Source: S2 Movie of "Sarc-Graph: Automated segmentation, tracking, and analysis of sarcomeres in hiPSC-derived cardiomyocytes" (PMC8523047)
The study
The authors present software that finds and follows z-discs and sarcomeres in movies of beating human induced pluripotent stem cell-derived cardiomyocytes, and test it on synthetic and real movies.

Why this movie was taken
E2 is a previously published recording (Toepfer et al.) reused as a demonstration. Cells on fibronectin-coated glass carry GFP on the z-disc protein titin (grey); z-discs mark the ends of sarcomeres about 2 µm long. Imaged with a 100X objective at 30 frames per second or more; no scale bar or clock. Left: the recording, with tracked sarcomeres as coloured marks (red more contracted, blue more relaxed) and a circle with lines sketching the average deformation. Top right: average principal stretches λ1 and λ2 (1 = no change from the reference frame, below 1 = shortening; λ1 is the smaller). Bottom right: normalized length of individual sarcomeres (pale) and their mean (black). Dots mark the current frame; x axes are frame numbers.

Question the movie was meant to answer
How do individual sarcomeres and the tracked population as a whole change in length over time, and does the deformation depend on direction?

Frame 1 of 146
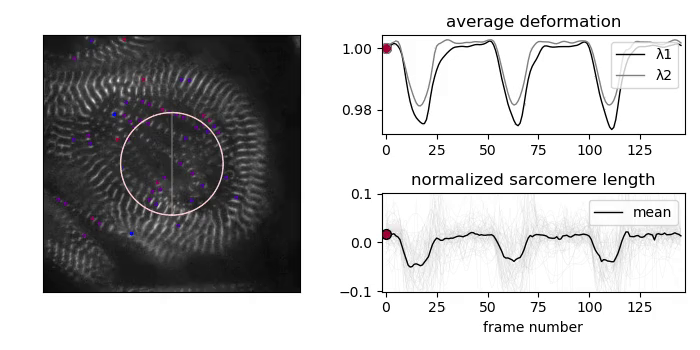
This hiPSC-derived cardiomyocyte is at rest between beats, its sarcomeres near their longest. Mean normalized length sits slightly above zero, on the plateau before the first dip; both stretches equal 1, although that value is set by the reference frame.

Titin-GFP marks the z-discs, which anchor the thin filaments and bound each sarcomere. Around the cell's periphery the z-discs stand roughly radially in register, so the myofibrils they cross must run around the cell, following its curved edge. The interior holds only short, scattered z-discs, probably thinner or less mature myofibrils around or beneath the nucleus. Parts of neighbouring cells also show striations.

In cardiomyocytes generally, an action potential raises cytosolic calcium, troponin and tropomyosin expose actin, and myosin pulls z-discs together; calcium reuptake then lets titin and other elastic elements restore length. Here only the mechanical output is visible.

The plotted traces cover three such cycles, testing whether sarcomeres shorten together and equally in all directions. Individual lengths already vary at rest, partly from real heterogeneity and probably partly from tracking error. Many tracked sarcomeres lie in the interior and few in the well-aligned rim, so the averages may underrepresent the strongest-looking myofibrils.

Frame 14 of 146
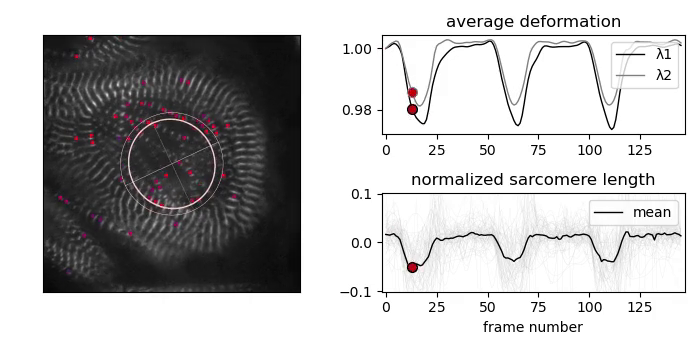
The cardiomyocyte has entered its first beat, with myosin pulling z-discs together in nearly all tracked sarcomeres. Mean length holds until about frame 7, then drops to roughly −0.05 by frame 13, a fall of about 6–7% in no more than about 0.2 s at the stated frame rate. Shortening spreads through the cell within a few frames, which fits a calcium rise reaching all myofibrils nearly together, though calcium is not imaged. Onset is not quite simultaneous: sarcomeres along the upper-left inner rim and farther left are half-shortened by frames 9–10, about two frames before most at the upper-right inner rim. Several in the lower-left neighbouring region remain only moderately shortened at frame 14.

Tissue-level deformation is smaller and later. Mean length has levelled off, yet λ1 (about 0.980) and λ2 (about 0.986) are still falling. Probably adhesion to glass, compliant untracked segments and differently oriented myofibrils dilute the shortening; in other hiPSC-cardiomyocytes, stiff substrates restrict whole-cell shortening without reducing individual sarcomere motion (PMC13574337). Smoothing could contribute to the lag. Both directions shorten, as expected from a ring-like myofibril layout, with a modest bias whose axis wandered at rest and steadied during contraction. The drawn circle exaggerates the strain.

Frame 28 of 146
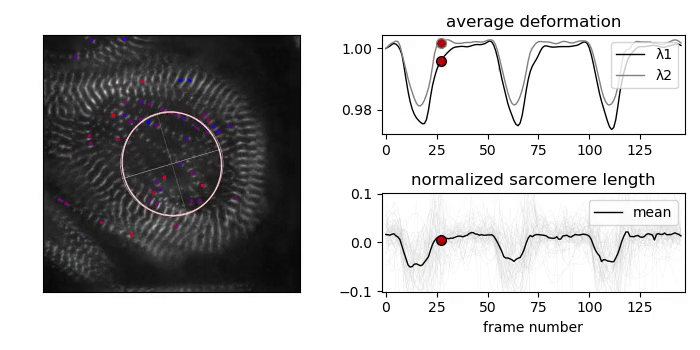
The cardiomyocyte has passed peak contraction and nearly finished relaxing. Mean sarcomere length stays near −0.05 until about frame 18, then rises to just above zero by frame 26, in at most about 0.27 s. Falling calcium and crossbridge detachment, with elastic recoil from compressed titin and the stretched surroundings, probably drive this; none is imaged directly.

Recovery is less uniform than onset. By frame 26 several sarcomeres near the upper-right inner rim are long while others in the lower interior remain short, and individual traces fan out, some overshooting. The well-aligned rim, hardly tracked, is later still: a run of about twelve sarcomeres on the cell's right side is still about 2% short at frame 26, and z-discs in the upper-left rim have slid past their resting positions by about a seventh of a sarcomere. In isolated myofibrils, the fast phase of relaxation starts when a few weaker sarcomeres suddenly lengthen (PMC7932984); the overshoots suggest a similar exchange of length here, although tracking error also adds spread.

λ2 bottoms near 0.982 around frame 17 and is back at about 1.002, whereas λ1 bottoms near 0.975 around frame 19 and is still about 0.996, so one direction recovers more slowly. The direction of strongest shortening rocks by about 40° but stays within about 30° of the cell's left–right axis, so a loose directional preference persists.

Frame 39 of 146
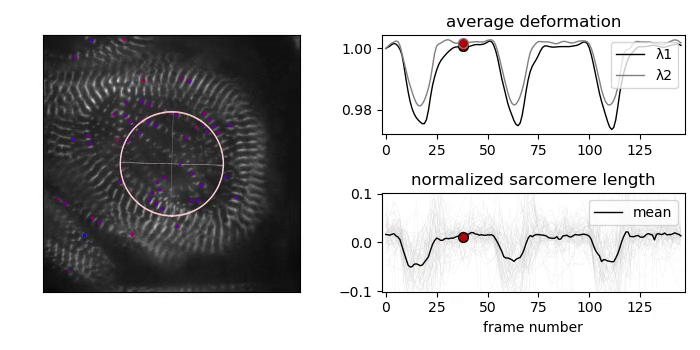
The cardiomyocyte is completing the slow tail of relaxation and settling to rest. Mean sarcomere length creeps only from about 0.006 to 0.012 over at most 0.37 s, whereas the fast phase recovered about 0.05 in less time, so most active shortening had already ended. In the rim, the late-shortened right side and the displaced upper-left z-discs return to their resting positions by about frame 31, so the last active or unbalanced tension has gone by then.

Individual sarcomeres converge behind that nearly flat mean. Long ones near the upper-right inner rim shorten back toward average, while short ones in the lower interior lengthen, mostly by frame 35. These opposite corrections support the idea that late-relaxing sarcomeres had been stretching early-relaxing neighbours, with titin probably restoring balance as the last crossbridges detach. Beat-related tracking error could mimic part of this, and a few sarcomeres in the neighbouring lower-left cell still differ.

λ1 climbs from 0.996 to about 1.000 while λ2 stays near 1.002, so the slower direction catches up and strain becomes almost isotropic. The lagging direction stays within about 10° of left–right, but with so small a difference it says little about cell architecture.

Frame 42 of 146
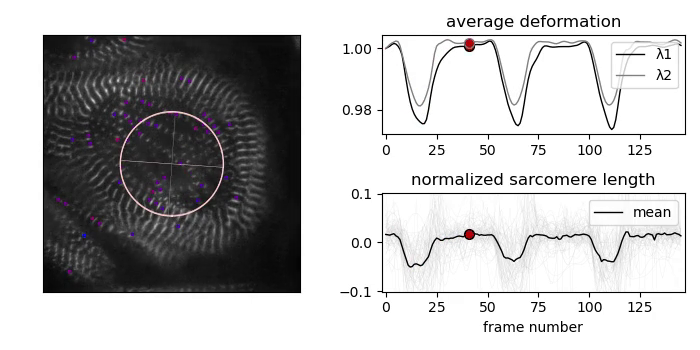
The cardiomyocyte is now essentially at diastolic rest. Over at most about 0.1 s, mean sarcomere length edges from about 0.01 to 0.016, its level before the beat. λ1 and λ2 stay within about 0.002 of 1, and the z-disc pattern shows no visible shift. The first contraction was therefore reversible, with no lasting shortening. Calcium is probably low and few crossbridges attached, so titin and the cell's attachments likely set this length.

Individual sarcomeres still fluctuate without acting together. One in the neighbouring lower-left cell reads long, then intermediate, then long again, while one at the main cell's lower-left edge switches from short to long after its marker disappears for two frames. On a 2 µm sarcomere, 1% is only about 20 nm, so localization error is the likeliest cause. This weakens my earlier reading of residual differences in the neighbouring cell as biological. The principal axes also rock by several degrees, and with strain this nearly isotropic, that carries no directional information.

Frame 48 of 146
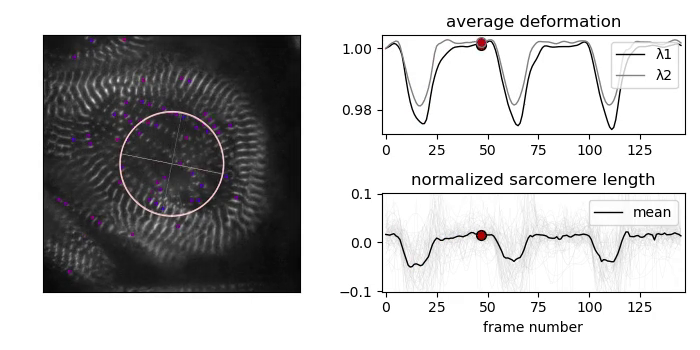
The cardiomyocyte stays in diastole, holding its resting length over at most 0.2 s. Mean sarcomere length remains near 0.015, λ1 and λ2 stay within about 0.002 of 1, and the z-disc pattern does not visibly shift. Neither the mean nor the stretches show a wave or partial contraction, so thin filaments are probably still largely blocked and passive elasticity is setting length. The plotted beats begin about 46 frames apart, so the next is only a few frames away; whether the cell is paced or spontaneous is not stated.

One sarcomere at the upper-left inner rim reads long, then strongly short by frames 46–47, then long-to-intermediate again at 48, while nearby sarcomeres barely change. A real local twitch should pull on its neighbours, so mislocated or mispaired faint z-discs are likelier. The sarcomere at the lower-left edge, long at frame 43, also returns to intermediate, supporting the localization-error reading.

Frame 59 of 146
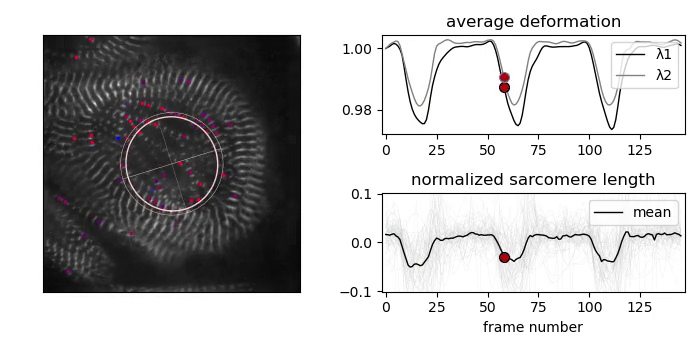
The cardiomyocyte has begun its second beat, with myosin again shortening most tracked sarcomeres. Mean length holds near 0.015 until about frame 53, then falls to about −0.03 by frame 59, in at most 0.2 s. The drop is somewhat slower than in the first beat, and the plotted minimum is shallower (about −0.04 versus −0.05). The stretches, however, reach nearly the same minima in both beats, so weaker contraction is unlikely. Regions are entering this beat less in step than before, and averaging sarcomeres that shorten at different moments flattens the mean.

Sarcomeres at the upper-left inner rim and farther left are strongly short by frame 57, while those at the upper-right inner rim, about three frames behind, are only moderately short even at frame 59. Leftward sarcomeres also shortened first in the first beat, hinting at a real regional difference in load or myofibril maturity. One left inner-rim sarcomere reads long at frames 57 and 59 among shortened neighbours; they may be stretching it, though mispaired z-discs could look the same.

Deformation lags again: λ1 (0.987) and λ2 (0.990) are only about halfway down, and their axes still swing.

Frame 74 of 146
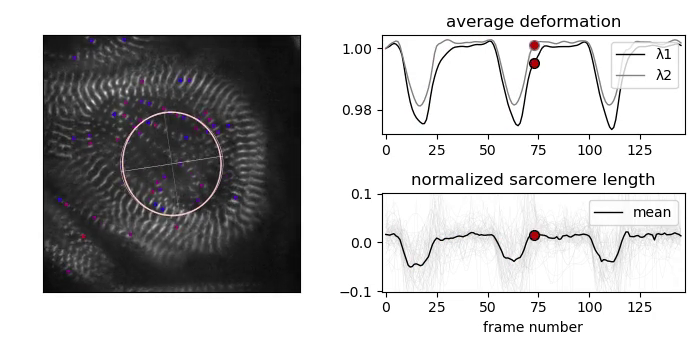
The cardiomyocyte has passed its second peak and largely relaxed. Mean sarcomere length bottoms near −0.04 around frame 64, then returns to about 0.015 by frame 74, in at most 0.33 s; falling calcium and crossbridge detachment probably allow this elastic re-lengthening. Individual sarcomeres shortened about as far as in the first beat, so the shallower mean reflects looser timing.

Relaxation is again staggered. Some upper-left inner-rim sarcomeres, short early, are already long at frame 67, while the upper-right group, slower to shorten, stays short until about 69 and lengthens by 71. Lower-interior sarcomeres are still mixed at 71, echoing their late recovery in the first beat, so regional timing may be real. The rim again trails: its right side is still nearly 2% short at frame 73, as upper-left rim z-discs slide past rest by about a sixth of a sarcomere, so late regions are probably pulling out early ones. A central sarcomere jumps from strongly short to long between 67 and 69, much as in the first beat; it may have yielded to contracting neighbours, or been mistracked.

The λ1–λ2 gap widens from about 0.003 to 0.008 by frame 67, making deformation most directional early in relaxation, probably because regions release unevenly. λ2 recovers to 1.001 while λ1 lags at 0.995, repeating the first beat. The λ1 axis swings about 30° and back, remaining within about 20° of left–right.

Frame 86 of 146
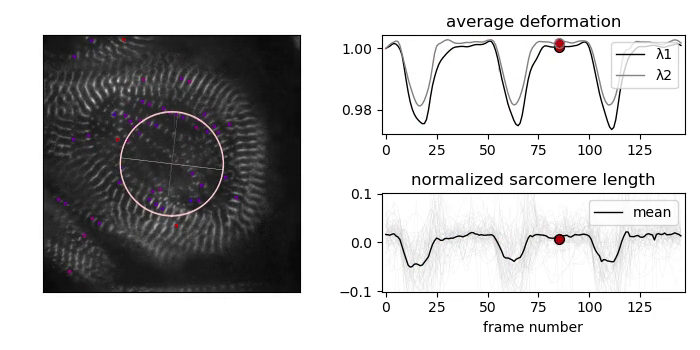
The cardiomyocyte completes its second relaxation and returns to diastolic rest. λ1 rises from 0.995 to about 1.000 by frame 78, in at most 0.13 s, then plateaus near λ2. This slow-direction catch-up took about one and a half times as long after the first beat, so its lag is not a fixed property of the cell. The rim's late-shortened right side and overshooting upper-left z-discs are back in place by about frame 77.

Sarcomere lengths even out behind a steady mean. Long sarcomeres along the upper inner rim and in the lower interior shorten toward average by about frame 80, while several short ones lengthen. This repeats the first-beat convergence and fits passive redistribution of length as the last crossbridges detach.

Mean length then slips from about 0.016 to 0.008 by frame 86 without matching whole-cell shortening. A left inner-rim sarcomere jumps in one frame, at 81, from mildly to strongly short and stays so among nearly average neighbours, and one below the interior flips from short to long and back. Such abrupt steps in a still cell point to mispaired z-discs, and a few could lower the mean, so this is unlikely to be renewed contraction. The axes' swing of about 35° again means little at such small strain.

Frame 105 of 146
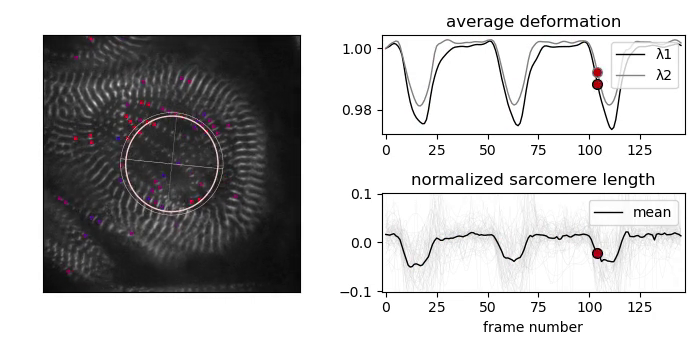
The cardiomyocyte leaves diastole and begins its third beat. Mean sarcomere length recovers from about 0.008 to 0.017 while the cell rests, so the earlier dip was not contraction. It then falls from around frame 100 to about −0.02 by 105, in at most 0.2 s. Onset comes about 47 frames after the last, so the rhythm is regular. At 30 frames per second that is about 39 beats per minute, close to the roughly 40 reported for unpaced cells of this kind (PMC6485312), so the beating is probably spontaneous.

The order of shortening repeats. Sarcomeres along the upper-left inner rim and farther left are strongly short by 105, whereas the upper-right inner rim and neighbouring lower-left cell are only moderately shortened. This third occurrence strengthens the case for regional differences in load, maturity or activation.

The left inner-rim sarcomere that read short at rest reads average at 102 and long at 105, as one there did in the second beat. I earlier called its resting reading probable mispairing; a weak sarcomere stretched by contracting neighbours now seems plausible, though repeatable mispairing remains possible.

λ1 (0.988) and λ2 (0.992) are only about halfway down.

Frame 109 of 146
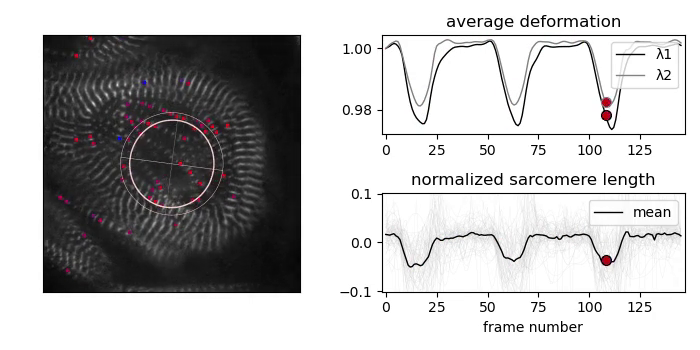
The cardiomyocyte reaches its third peak of sarcomere shortening, with force apparently passing from early to late regions. Mean length falls from about −0.02 to −0.04 by frame 107, then levels off while individual sarcomeres keep changing. Those along the upper-left inner rim, strongly short at 105, ease to moderately short by about 107, as the upper-right inner rim and right interior become strongly short. The flat mean thus hides opposing changes: late sarcomeres may be pulling out early ones whose crossbridges are detaching, or activation may simply be staggered.

Overall deformation still deepens, with λ1 falling from 0.988 to 0.978 and λ2 from 0.992 to 0.982 in at most 0.13 s. Continued shortening of untracked sarcomeres could contribute, as could smoothing. The gap stays near 0.004 and the axes swing less than about 10°, so this phase is only modestly directional.

The left inner-rim sarcomere remains long through 109, strengthening the weak-sarcomere reading without excluding mispairing. In the upper rim, one sarcomere turns long at 108 and stays long at 109, whereas another reads strongly long only at 107, probably a tracking error.

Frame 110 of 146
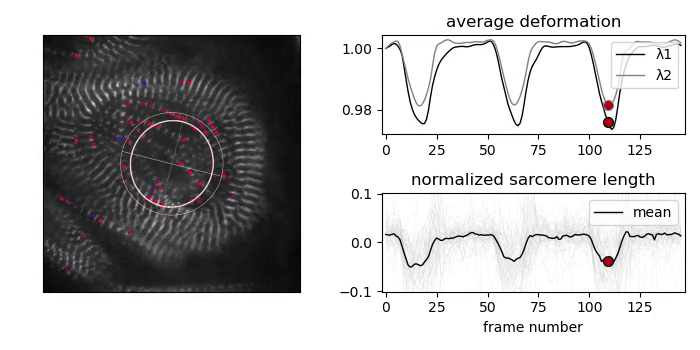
The cardiomyocyte stays near peak contraction for one more frame, at most about 33 ms. Mean sarcomere length holds near −0.04, so shortening and re-lengthening roughly cancel across the tracked population. The upper-right inner rim and right interior remain strongly short, while two sarcomeres in the left part of the cell, among the early-shortening group, ease to moderately short. That fits early regions yielding before late ones, but changes this small over one frame could also be localization error.

Overall deformation deepens slightly: λ1 falls from about 0.978 to 0.976 and λ2 from 0.982 to 0.981. Both directions are thus near their minima, λ1 slightly later, as in the first beat. The axes turn only about 8°.

The left inner-rim sarcomere remains long, still compatible with stretching by its neighbours. The upper-rim sarcomere that turned long at 108 also stays long, so brief mistracking is a weak explanation for it, although steady mispairing is not excluded.

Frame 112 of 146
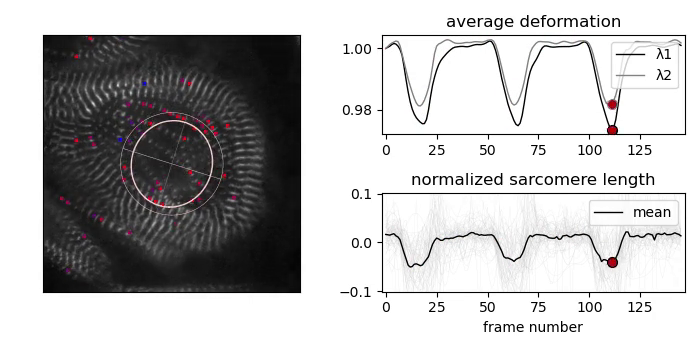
The cardiomyocyte is at the turning point of its third beat, with one direction still shortening while the other has begun to release. Over at most 0.07 s, λ1 falls from about 0.976 to 0.974, slightly deeper than in earlier beats, while λ2 edges up to about 0.982. The gap grows from roughly 0.005 to 0.008, with the stronger shortening running roughly left to right across the cell, within about 20° of that axis, as it did near the peaks of both earlier beats. A gap of the same size opened early in both earlier relaxations, but a smaller one was already present while both directions were shortening. Directionality therefore probably reflects both a standing left–right bias, perhaps from cell shape or myofibril layout, and staggered release.

Sarcomeres along the upper-left inner rim lengthen from short toward intermediate, while the upper-right group stays strongly short; mean length remains near −0.04. Probably early regions are losing crossbridges and being drawn out by late ones.

The long left inner-rim and upper-rim sarcomeres persist, which argues against one-frame noise but not against consistent mispairing. Another left-sided long reading appears only at 111, as expected of tracking error.

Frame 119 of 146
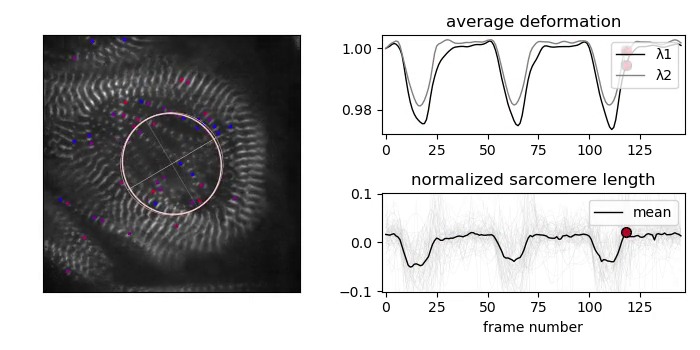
The cardiomyocyte goes through the fast phase of its third relaxation. Mean sarcomere length holds near −0.04 until about frame 113, then rises to about 0.02, slightly above rest, by 119, in at most 0.2 s. Falling calcium, crossbridge detachment and elastic recoil probably drive this.

The upper-right inner rim, last to shorten, goes from strongly short at 113 to mostly long by 118, as in both earlier beats, while several upper-left sarcomeres still read short at 117–118. The upper-left easing near peak was therefore not a completed early release as I suggested. The aligned rim again releases last: its right side is still about 2% short at 119, while upper-left rim z-discs have slid past rest by about a fifth of a sarcomere, consistent with late-relaxing stretches pulling on those already free. A central sarcomere flips from strongly short to long between 115 and 117, as one did at the same phase of both earlier beats, so sudden yielding or a repeatable tracking error is likelier than random noise.

The long left inner-rim reading disappears by 114, just as force probably falls, as expected if neighbours had been stretching it.

λ2 recovers to 0.999 and λ1 only to 0.994, while the axes swing about 45°, again consistent with staggered regional release.

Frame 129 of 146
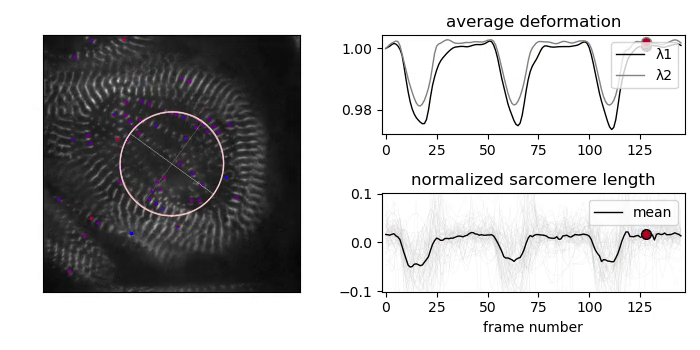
The cardiomyocyte finishes its third relaxation and returns to diastolic rest. λ1 rises from 0.995 to about 1.000 by frame 124, in at most 0.17 s, and λ2 from 0.999 to 1.002; both then plateau. This catch-up is nearly as quick as after beat two, leaving the slower first beat as the exception.

Sarcomere lengths redistribute within the first three frames. Long sarcomeres at the upper-right inner rim and centre shorten toward average while short ones in the lower interior lengthen, and mean length slips from its slight overshoot of 0.02 to about 0.01, then returns to 0.016. This third convergence fits passive rebalancing by titin as the last crossbridges detach.

One left inner-rim sarcomere again reads strongly short at rest from 122, near where a sarcomere read long during contraction. That pattern, opposite to its neighbours', fits a weak sarcomere, though beat-locked mispairing remains possible. Another, farther up that rim, flips short–long–short, probably from localization error. The axes swing about 70° as strain becomes nearly isotropic, so they carry little directional information.

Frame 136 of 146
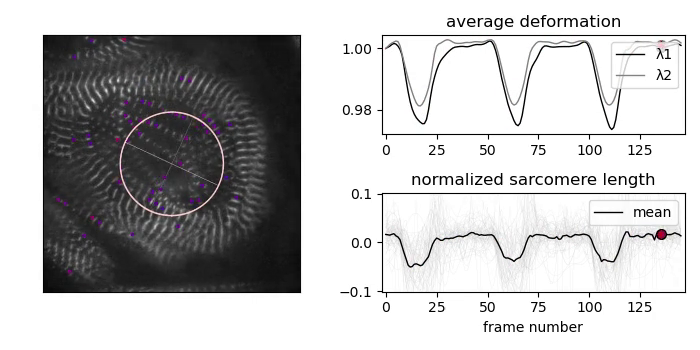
The cardiomyocyte rests in diastole between beats, with elastic elements holding its length over at most 0.23 s. Mean sarcomere length stays near 0.015 except for a dip to about 0.005 around frame 133, and recovers by the next frame. Contraction in this cell takes several frames to develop and lowers both stretches, which do not fall here, so the dip is probably measurement noise. At 133, one upper-rim sarcomere and one below the interior read strongly short; the first is average at 134, long at 135 and average again at 136, far too erratic for crossbridge cycling in an otherwise still myofibril.

The left inner-rim sarcomere stays short throughout. If each length is normalized to that sarcomere's own average, a sarcomere stretched during beats would read relatively short at rest without any residual contraction, though consistent mispairing is still possible.

λ1 and λ2 nearly merge at about 1.001, so resting strain is essentially isotropic. At the earlier rhythm, the next beat should start around the movie's end.

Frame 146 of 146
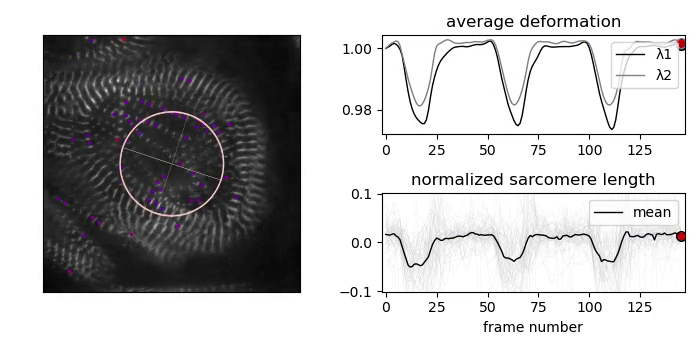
The cardiomyocyte stays in diastole for at most another 0.33 s, and the recording ends before a fourth beat can be confirmed. Mean sarcomere length holds near 0.015–0.02, easing to about 0.013 at the last frame. λ1 and λ2 rise slightly to about 1.002 and 1.003 by frames 143–144, then dip by about 0.001. A similar small rise and turn preceded the earlier beats, so new activation is possible at this roughly 46-frame rhythm, but the change is within resting fluctuation. The rise could be late elastic settling or a smoothing artefact.

The left inner-rim sarcomere remains short, while isolated long readings at the upper rim, lower-left edge and upper-left inner rim vanish within a frame or two, as localization errors would.

Across three reversible beats, mean tracked length fell about 5–7%, while the average stretches fell only about 2–2.7%. Shortening was modestly directional, with its strongest direction rocking but staying within about 30° of the cell's left–right axis, and sarcomeres differed more in timing and relaxation than the smooth mean suggests.

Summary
This hiPSC-derived cardiomyocyte beats regularly, shortening and then fully recovering its sarcomeres. Titin-GFP shows well-aligned z-discs around the rim, implying myofibrils that run around the cell, and sparser z-discs inside, where many tracked sarcomeres lie. In cardiomyocytes generally, calcium lets myosin pull z-discs together; its removal lets titin and other elastic elements restore length. Neither calcium nor force was imaged.

Shortening began near frames 7, 53 and 100, about 46–47 frames or at most 1.6 s apart. At 30 frames per second this is close to the 40 beats per minute reported for unpaced cells of this kind (PMC6485312), so the beating is probably spontaneous. Mean normalized length fell from about 0.015 to −0.05, −0.04 and −0.04 (lowest at frames 13–18, about 64, and 107–113), then recovered by about frames 26, 74 and 119. Individual sarcomeres shortened about equally far each time; the shallower later means fit looser timing. λ1 reached about 0.974–0.976 near frames 19, 65 and 112; λ2 reached about 0.982. λ1 recovered later than λ2 each time, slowest after beat one. The cell ended at rest, with no lasting shortening or confirmed fourth beat.

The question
The movie answers most of this. The population result is clear: mean tracked length fell about 5–7% in three reversible beats (frames 7–26, 53–74, 100–119). Most individual sarcomeres followed but differed in timing and amount, especially during relaxation (frames 26, 67–71, 105–119); tracking error limits confidence in single traces. Deformation depended modestly on direction: near peak, λ1 was about 2.5% and λ2 about 1.8% below the reference, and the gap reached about 0.008 near frames 25, 67 and 112, against about 0.002 at rest. λ1 is smaller by definition, but its direction stayed within about 30° of the cell's left–right axis in every beat, rocking by 35–50°, so a loose preference is real. It is weak beside sample E1 from the same paper, where λ1 fell similarly while λ2 stayed near 1. The well-aligned rim is undersampled; a run of about twelve right-rim sarcomeres shortened about 2–2.5% overall, unevenly.

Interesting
First, sarcomeres along the upper-left inner rim and farther left shortened before upper-right ones in all three beats, by about 2, 3 and 4 frames. Upper-left sarcomeres eased early but released fully no sooner. This could reflect local differences in calcium, load or maturity. Confidence in the order is fairly high, in its cause low; image calcium alongside titin-GFP over many beats.

Second, relaxation looks like a tug-of-war. When the tracked mean had just recovered (frames 25–26, 73, 119), the right rim was still about 2% short and upper-left rim z-discs had slid past rest by about a seventh to a fifth of a sarcomere, returning within a few frames. Upper-right inner-rim sarcomeres overshot each time. A left inner-rim sarcomere read average in beat one's contraction, long in beats two and three, and short at rest; it may be weak, though one-frame jumps such as frame 81 suggest mispairing. In other hiPSC-cardiomyocytes such heterogeneity is largely random from beat to beat (PMC13574337), so repeated behaviour here would be notable. Confidence is moderate for the rim, low for that sarcomere; track rim z-discs by hand over many beats, then sever neighbouring myofibrils by laser.

Third, average stretches fell only about 2–2.7%, less than mean sarcomere length, and lagged its early fall. Stiff substrates elsewhere restrict whole-cell shortening but not single-sarcomere motion (PMC13574337), so adhesion to glass is a good candidate; compliant regions or mixed myofibril orientations could add dilution, and smoothing some lag. Confidence is high for the amplitude mismatch, low for its cause. Vary substrate stiffness, track the rim and reanalyse without smoothing.

